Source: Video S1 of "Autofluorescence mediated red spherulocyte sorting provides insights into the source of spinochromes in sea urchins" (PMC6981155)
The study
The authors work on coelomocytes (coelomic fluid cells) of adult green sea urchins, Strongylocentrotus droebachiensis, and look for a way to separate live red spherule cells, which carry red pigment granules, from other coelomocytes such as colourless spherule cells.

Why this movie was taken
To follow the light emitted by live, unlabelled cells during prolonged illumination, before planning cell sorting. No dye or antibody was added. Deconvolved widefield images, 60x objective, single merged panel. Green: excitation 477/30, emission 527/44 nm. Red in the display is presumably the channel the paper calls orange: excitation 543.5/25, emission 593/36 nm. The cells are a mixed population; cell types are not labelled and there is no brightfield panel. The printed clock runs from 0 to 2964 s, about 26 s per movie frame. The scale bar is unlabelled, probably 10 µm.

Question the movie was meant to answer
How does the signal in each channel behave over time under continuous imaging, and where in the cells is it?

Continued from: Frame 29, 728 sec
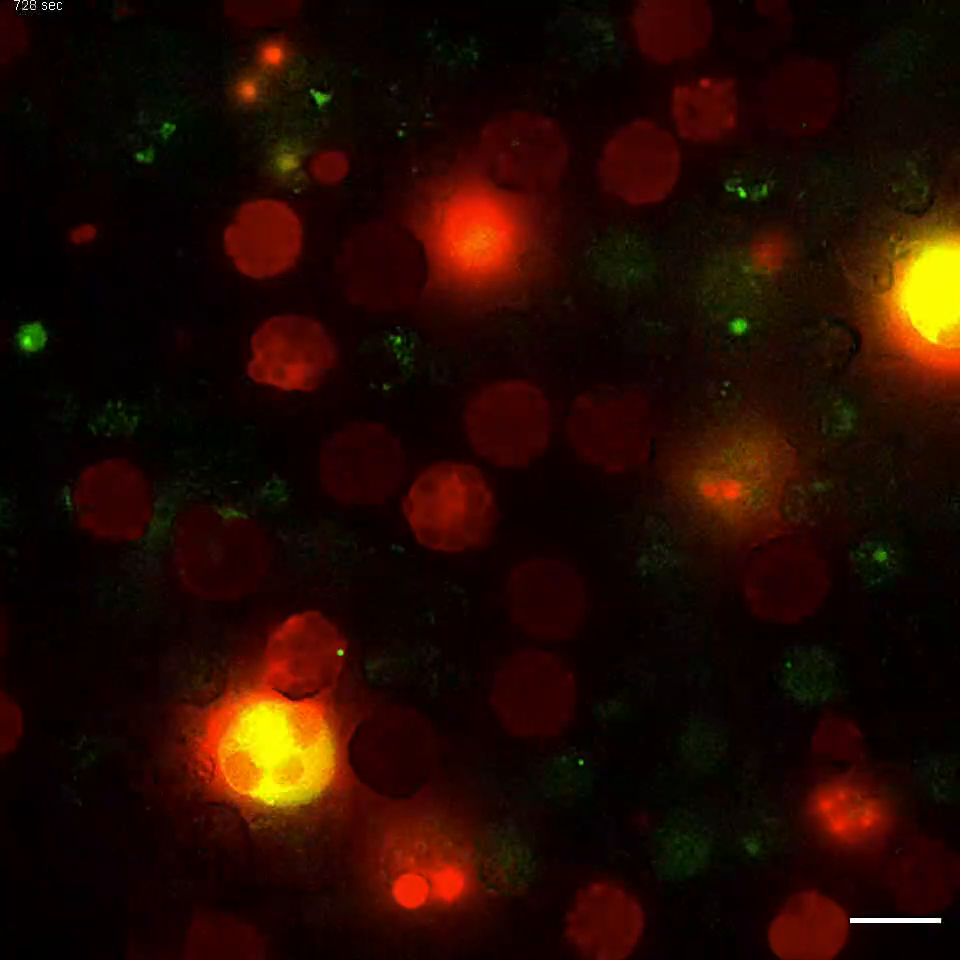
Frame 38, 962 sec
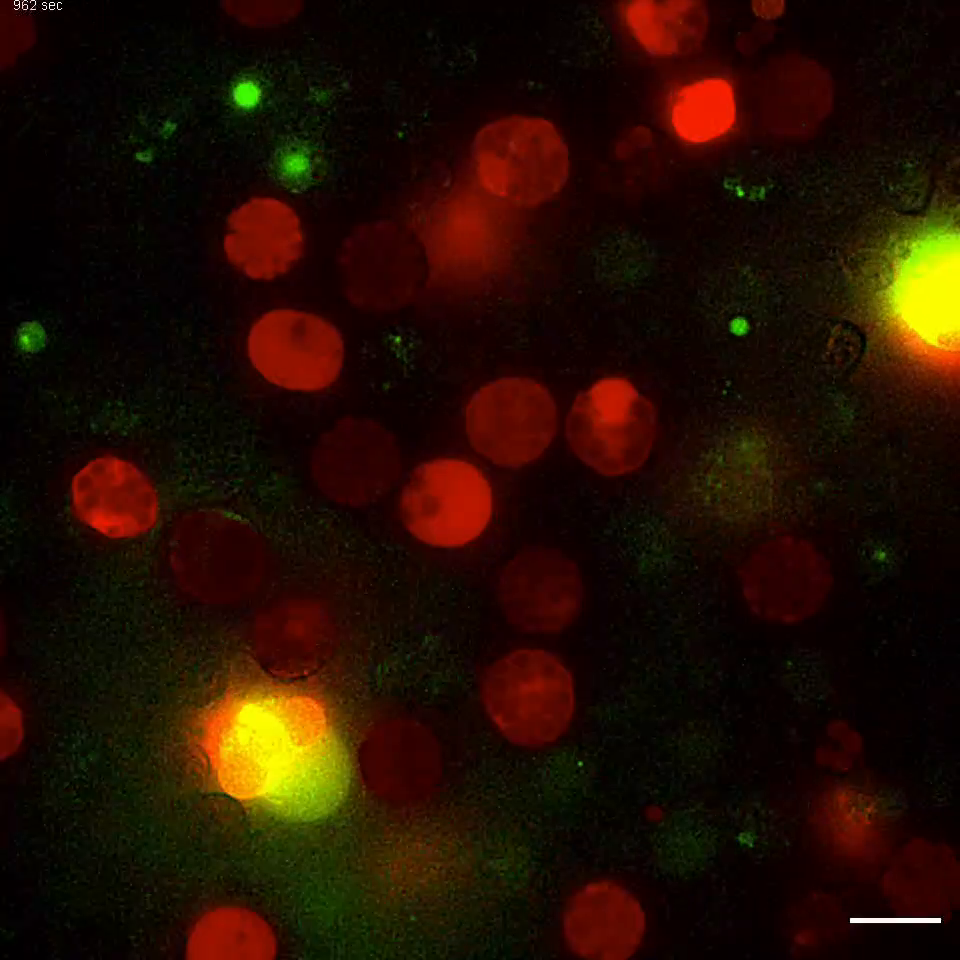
The apparently quiet 593 nm cells are now entering a second wave, so dimness marked delay rather than resistance. The upper-right cell brightens, turns mottled, fills uniformly by 884 s and is empty by 910 s, leaving faint round bodies. The cell touching the lower-left cell also brightens and is empty by 858 s. A lower-right cell loses its contents at 780 s, then refills evenly at 832 s, so a breached cell body can be charged again. None of these shows obvious 527 nm gain first, so that stage is not required for lysis. Other cells homogenise around dark, vacuole-like patches. A mid-field cell gains a bright, 4–5 µm rounded cap that bulges from its edge, possibly spherule-free cytoplasm or a blister filled with released pigment, or a nucleus binding it. The upper-central haloed cell also fails, dropping sharply at 858 s.

The lower-left cell refills to saturation after its dip. A 527 nm-rich bulge, probably a membrane bleb, appears by 936 s; signal then falls as haze spreads within 26 s, so the breach belongs here.

A loose upper-left body shifts from 593 nm through dual to 527 nm emission, strengthening photoproduct formation within granule material, though pH change remains possible.

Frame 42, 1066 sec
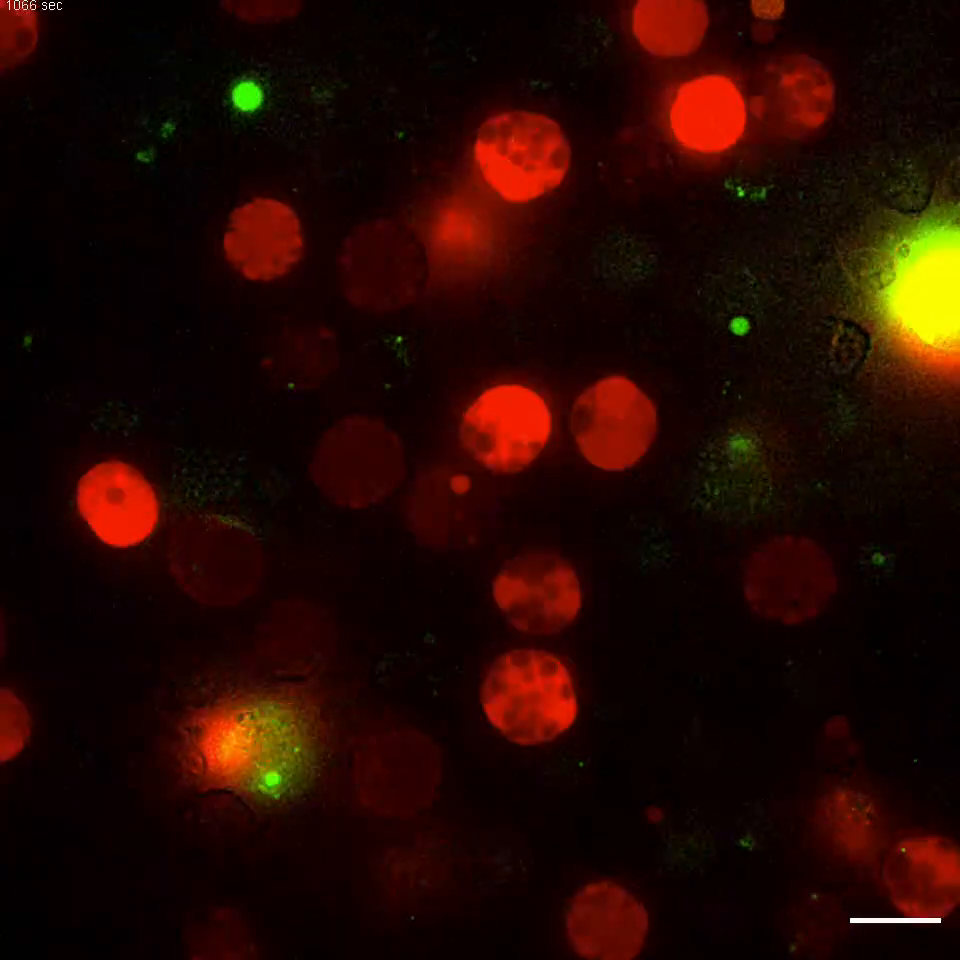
The second wave is now clear: pigment or photoproduct appears to move from spherules into the surrounding cytoplasm, fill the cell, then escape at lysis. In several cells, rounded dark bodies sit in a brightening 593 nm network, reversing the early pattern of emitting spherules; they are probably depleted or slower-brightening spherules. The left and mid-field cells then fill almost uniformly, and the latter's cap stops standing out, so it was probably a local pool or a nucleus that filled first. Three cells already filled at 962 s lose their contents within single 26 s steps: two by 988 s, the oval one by 1014 s. Filling therefore takes minutes, but rupture is fast. None gains obvious 527 nm emission first.

The lower-left remnant keeps large dual-emitting bodies until 1040 s, then loses them in one step, so these compartments outlast the cell's breach. The haloed 527 nm body vanishes as nearby haze briefly rises, suggesting release. Two dim right-hand cells begin mottling, while others remain delayed.

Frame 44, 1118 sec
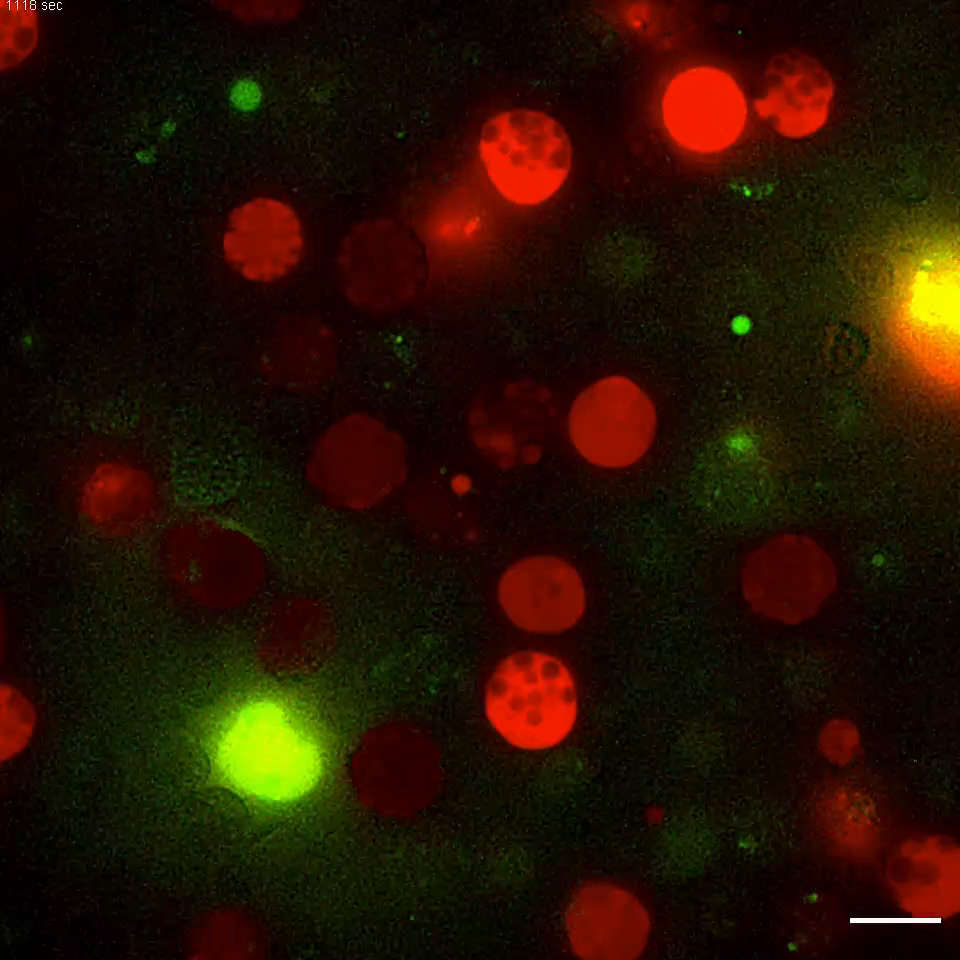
Granule-packed cells continue along the fill-then-lyse sequence, with several reaching rupture close together. The mid-field cell loses its soluble contents by 1092 s and keeps only a few rounded bodies; the left and uppermost cells fail by 1118 s. Others are earlier: dark bodies blend into two cells as they fill evenly, while elsewhere they stand out sharply in a brightening 593 nm network. The saturated upper-right cell also widens, from about 8.6 to 9.5 µm, probably by osmotic swelling, though glare may exaggerate this.

Already emptied bodies can recharge. The lower-right cell that lost its contents at 780 s fills evenly again at 1092 s and is dark by 1118 s, so this rapid flash is a refilling remnant, perhaps fed by late-opening spherules, rather than a fresh cell lysing.

The lower-left site is not spent: within the last 26 s it flares in both channels and 527 nm haze spreads around dark neighbours, which absorb it or keep it out. A blurred 593 nm body beside the remnant disappears in the same step, so a second cell at another depth probably burst there, although trapped remnant pigment could also have been released.

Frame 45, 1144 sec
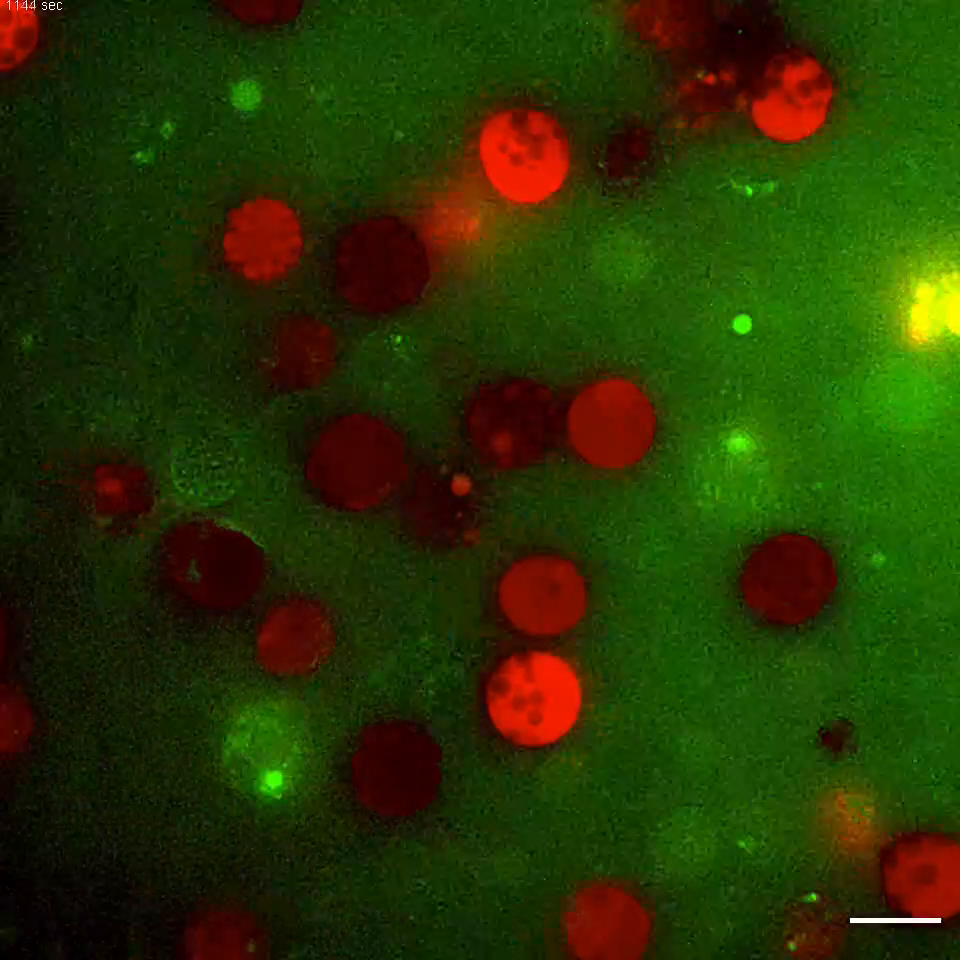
Several cells release soluble contents together, and the 527 nm haze rises across most of the field within 26 s. It is strongest toward the upper right-edge cell, which was strongly dual-emitting until now and here loses its surrounding 593 nm glow but keeps a dual-emitting cluster, so this is probably the main source. The saturated upper-right cell also lyses, leaving small bodies, and the lower-left flare collapses to a 527 nm ghost with one bright spot, perhaps photoproduct bound to the nucleus or residual cytoplasm.

The haze also tests why some cells look dark. Delayed cells stay dark, but so do mid-field remnants that have recently lost their contents, whereas remnants of the first cells to fail now light up with the haze. Dark silhouettes therefore do not prove intact membranes; residual pigment that still absorbs the light fits better, although gelled contents may keep released material out. Elsewhere filling continues, and fewer dark bodies remain in the brightest cells. Above the ghost, the cell body that emptied at 858 s briefly refills at 593 nm.

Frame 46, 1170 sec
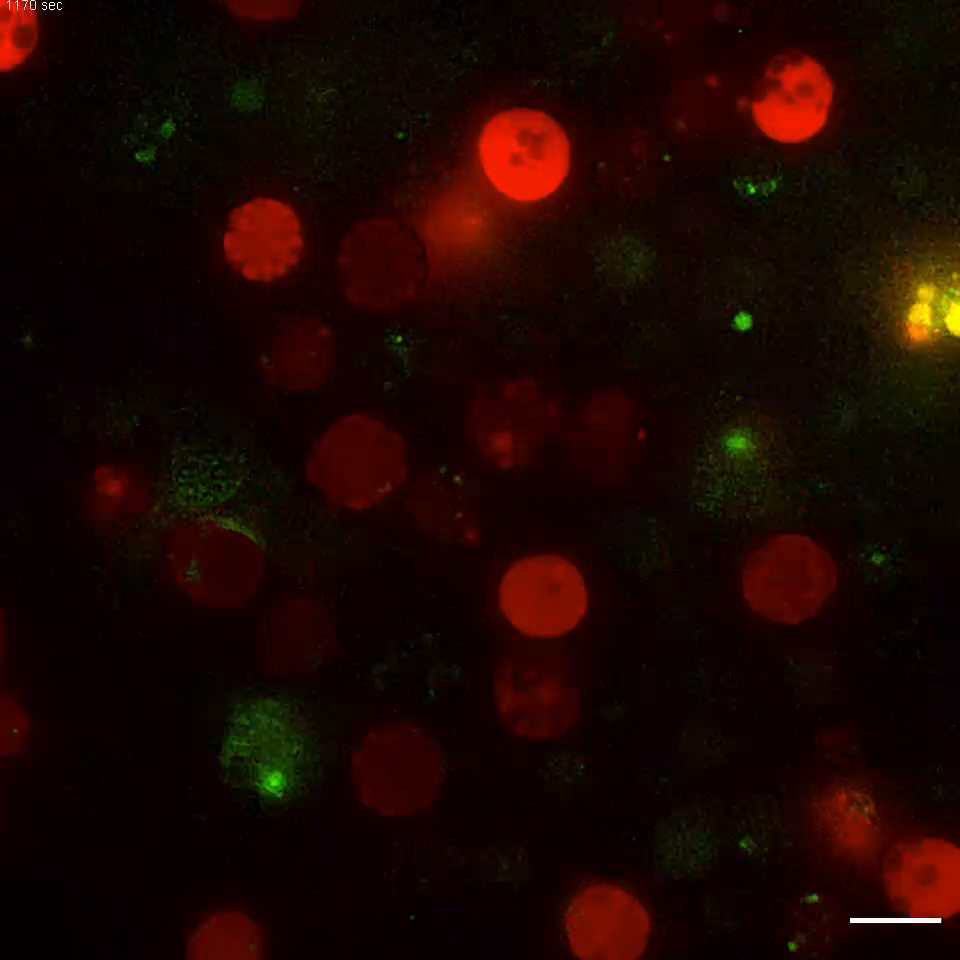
Two more granule-packed cells lose their soluble contents within 26 s, at different stages of filling. The evenly filled mid-field cell drops to a faint remnant with one small 593 nm body. The lower-central cell fails while dark bodies are still distinct inside it, leaving a mottled remnant, so my fill-then-lyse sequence needs correcting: even filling is not required for rupture. The remnant above the 527 nm ghost fades again after its brief refill, so such flashes last only a frame or so.

The 527 nm haze clears over the same step while bright puncta persist, as expected if a small photoproduct diffuses away, perhaps with bleaching. These losses do not sustain the haze, which favours the dual-emitting right-edge cell as its source; that cell's cluster now resolves into separate rounded bodies. Products released from cells emitting only at 593 nm may differ chemically or dilute below detection.

Delayed cells are joining the sequence: the mid-right one brightens and gains a lobed edge, probably as its spherules begin photoconverting.

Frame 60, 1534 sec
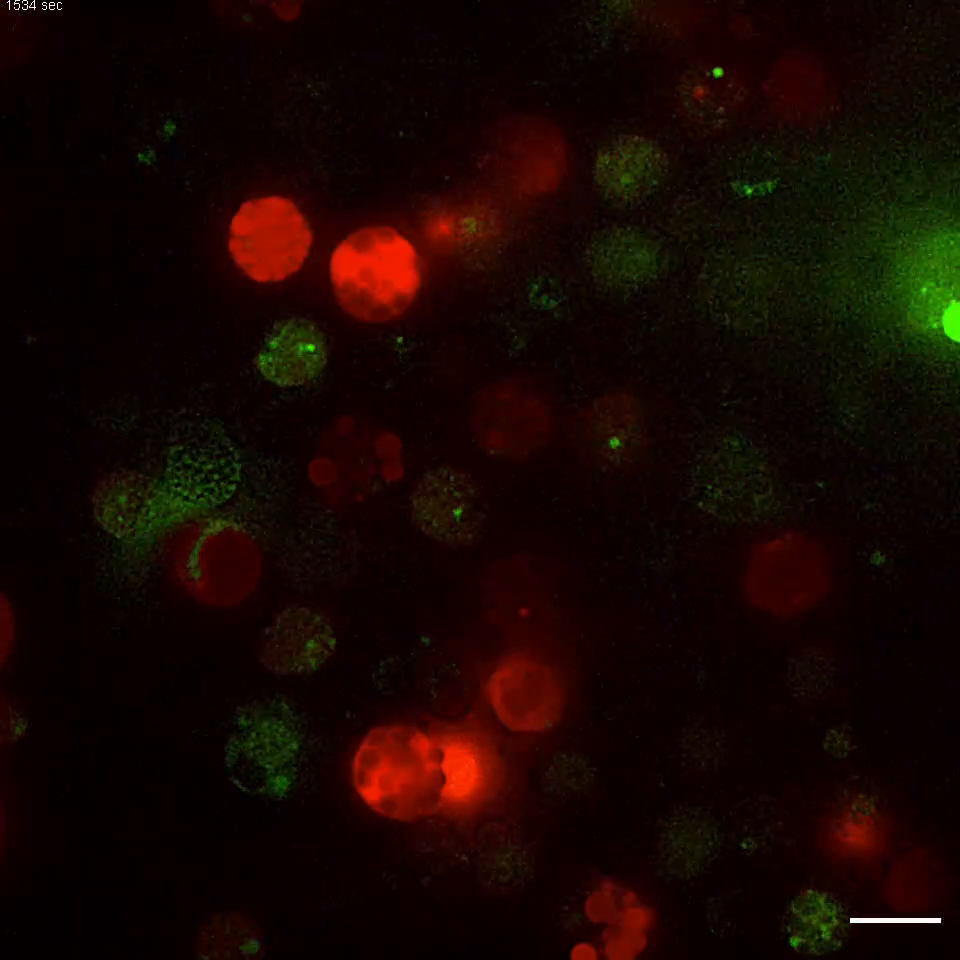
The second wave runs to completion in most granule-packed cells, and their remnants now acquire a new signature. The mid-right cell goes from mottled to evenly filled by 1352 s, falls sharply by 1404 s, then fades slowly, as if soluble emitter escapes first and bound material later. The lower-right edge cell floods its surroundings with 593 nm haze at 1222 s, which clears by 1300 s. That corrects my suggestion that release from 593 nm-only cells goes undetected.

A delayed lower-central cell grows a side compartment from about 1222 s. It contains no visible spherules, brightens before the cell body, and meets it along a scalloped edge of dark spherules, so it is probably a plasma-membrane blister filling with leaked pigment; a second cell behind it is less likely.

Several emptied remnants develop mottled 527 nm emission over minutes. Bound photoproduct may be accumulating, or lost pigment may no longer mask intrinsic fluorescence. Others flash at 593 nm for a single frame. The right-edge cluster also shifts from dual to mainly 527 nm emission, then spreads 527 nm haze by 1534 s.

The bottom cell gains 527 nm emission while intact, then leaves rounded 593 nm bodies, so the second wave can include that stage. The upper-left lobed cell still holds its contents, and its dim neighbour has only now brightened.

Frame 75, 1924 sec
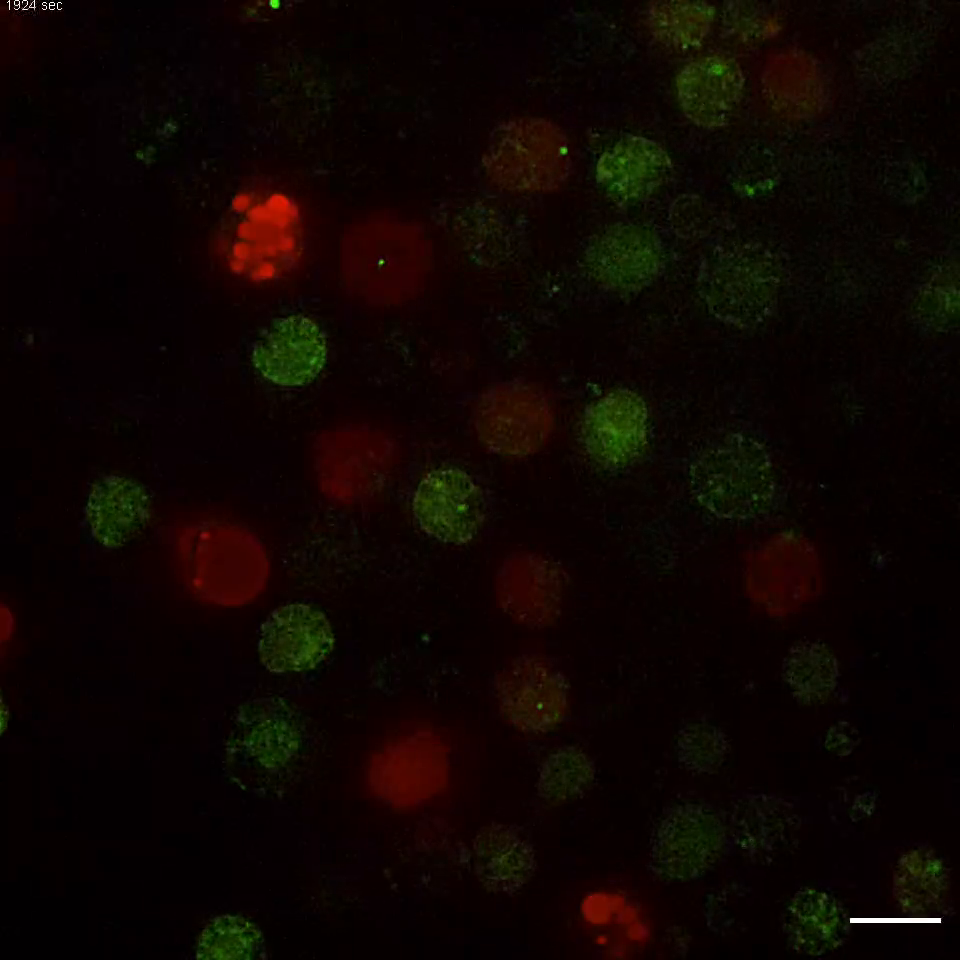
Most of the remaining strongly charged granule-packed cells finish leaking and rupture, so emission now comes mainly from what stays bound in their remnants. The mottled upper-left neighbour fills evenly by 1612 s and is empty by 1638 s. The lower-central cell and its blister saturate by 1716 s; the blister is gone by 1742 s, leaving the body evenly filled, and the body empties by 1768 s, so the blister probably burst or drew back first. The upper-left lobed cell fails differently: it gains a 527 nm crescent and network, sheds 527 nm haze by 1794 s, then exposes a cluster of discrete 593 nm spherules. Its spherules therefore survive loss of cytoplasm. The upper-central remnant flashes at 527 nm with local haze at 1560 and 1794 s, so old remnants still release photoproduct.

Rounded mottled bodies, some at sites of emptied cells, then gain 527 nm emission over minutes. Two lower-central remnants regain 593 nm emission first and become dual by 1924 s. Sudden unmasking fits this slow gain poorly; photoproduct is probably building up on residual protein or membrane. Display rescaling is a weaker explanation, because some 527 nm bodies barely change.

The left 527 nm ghost and the strip across its 593 nm neighbour vanish together by 1664 s, so the strip probably belonged to the ghost. That smooth neighbour stays intact.

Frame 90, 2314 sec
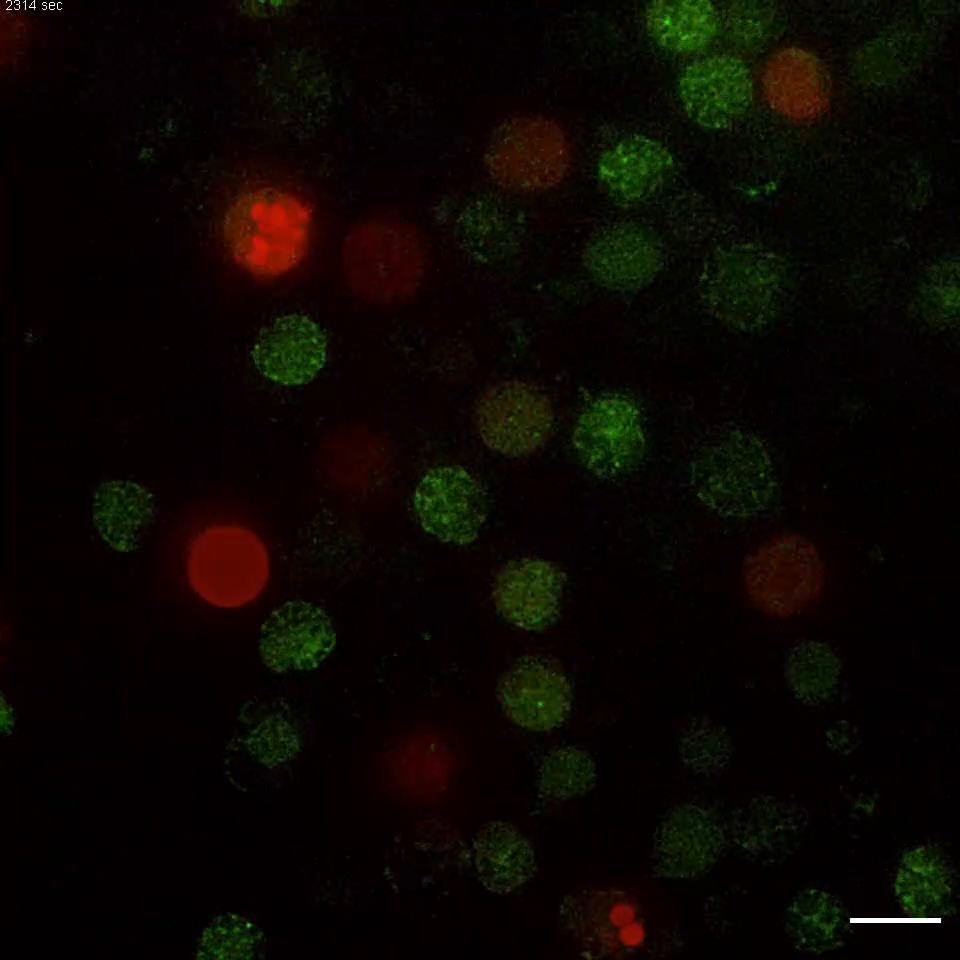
The emptied granule-packed sites still release pigment or photoproduct, in pulses. The lower-central remnant, already emptied once, floods at 593 nm by 1976 s and empties by 2028 s, floods again at 2080–2106 s, and once more for a single frame at 2184 s; a mid-field remnant does the same at 1976 and 2236 s, and the mid-right one at 2054 s. Late-opening spherules could refill a residual gel, though a second cell at another depth could produce the same pulses. The left-edge cell probably ruptures near 2236 s: 593 nm haze surrounds a dark neighbour, then clears.

Spherules fail individually. The upper-left cluster thins, with dual-emitting material around it at 2054 s and again at 2314 s; the lower cluster is down to two round bodies. Mid-field and upper-edge remnants meanwhile shift toward 527 nm emission, consistent with bound photoproduct maturing.

The left-hand smooth cell loses its adjoining crescent and edge spots by 2236 s, yet stays sharply bounded and brightens, so its own contents remain contained.

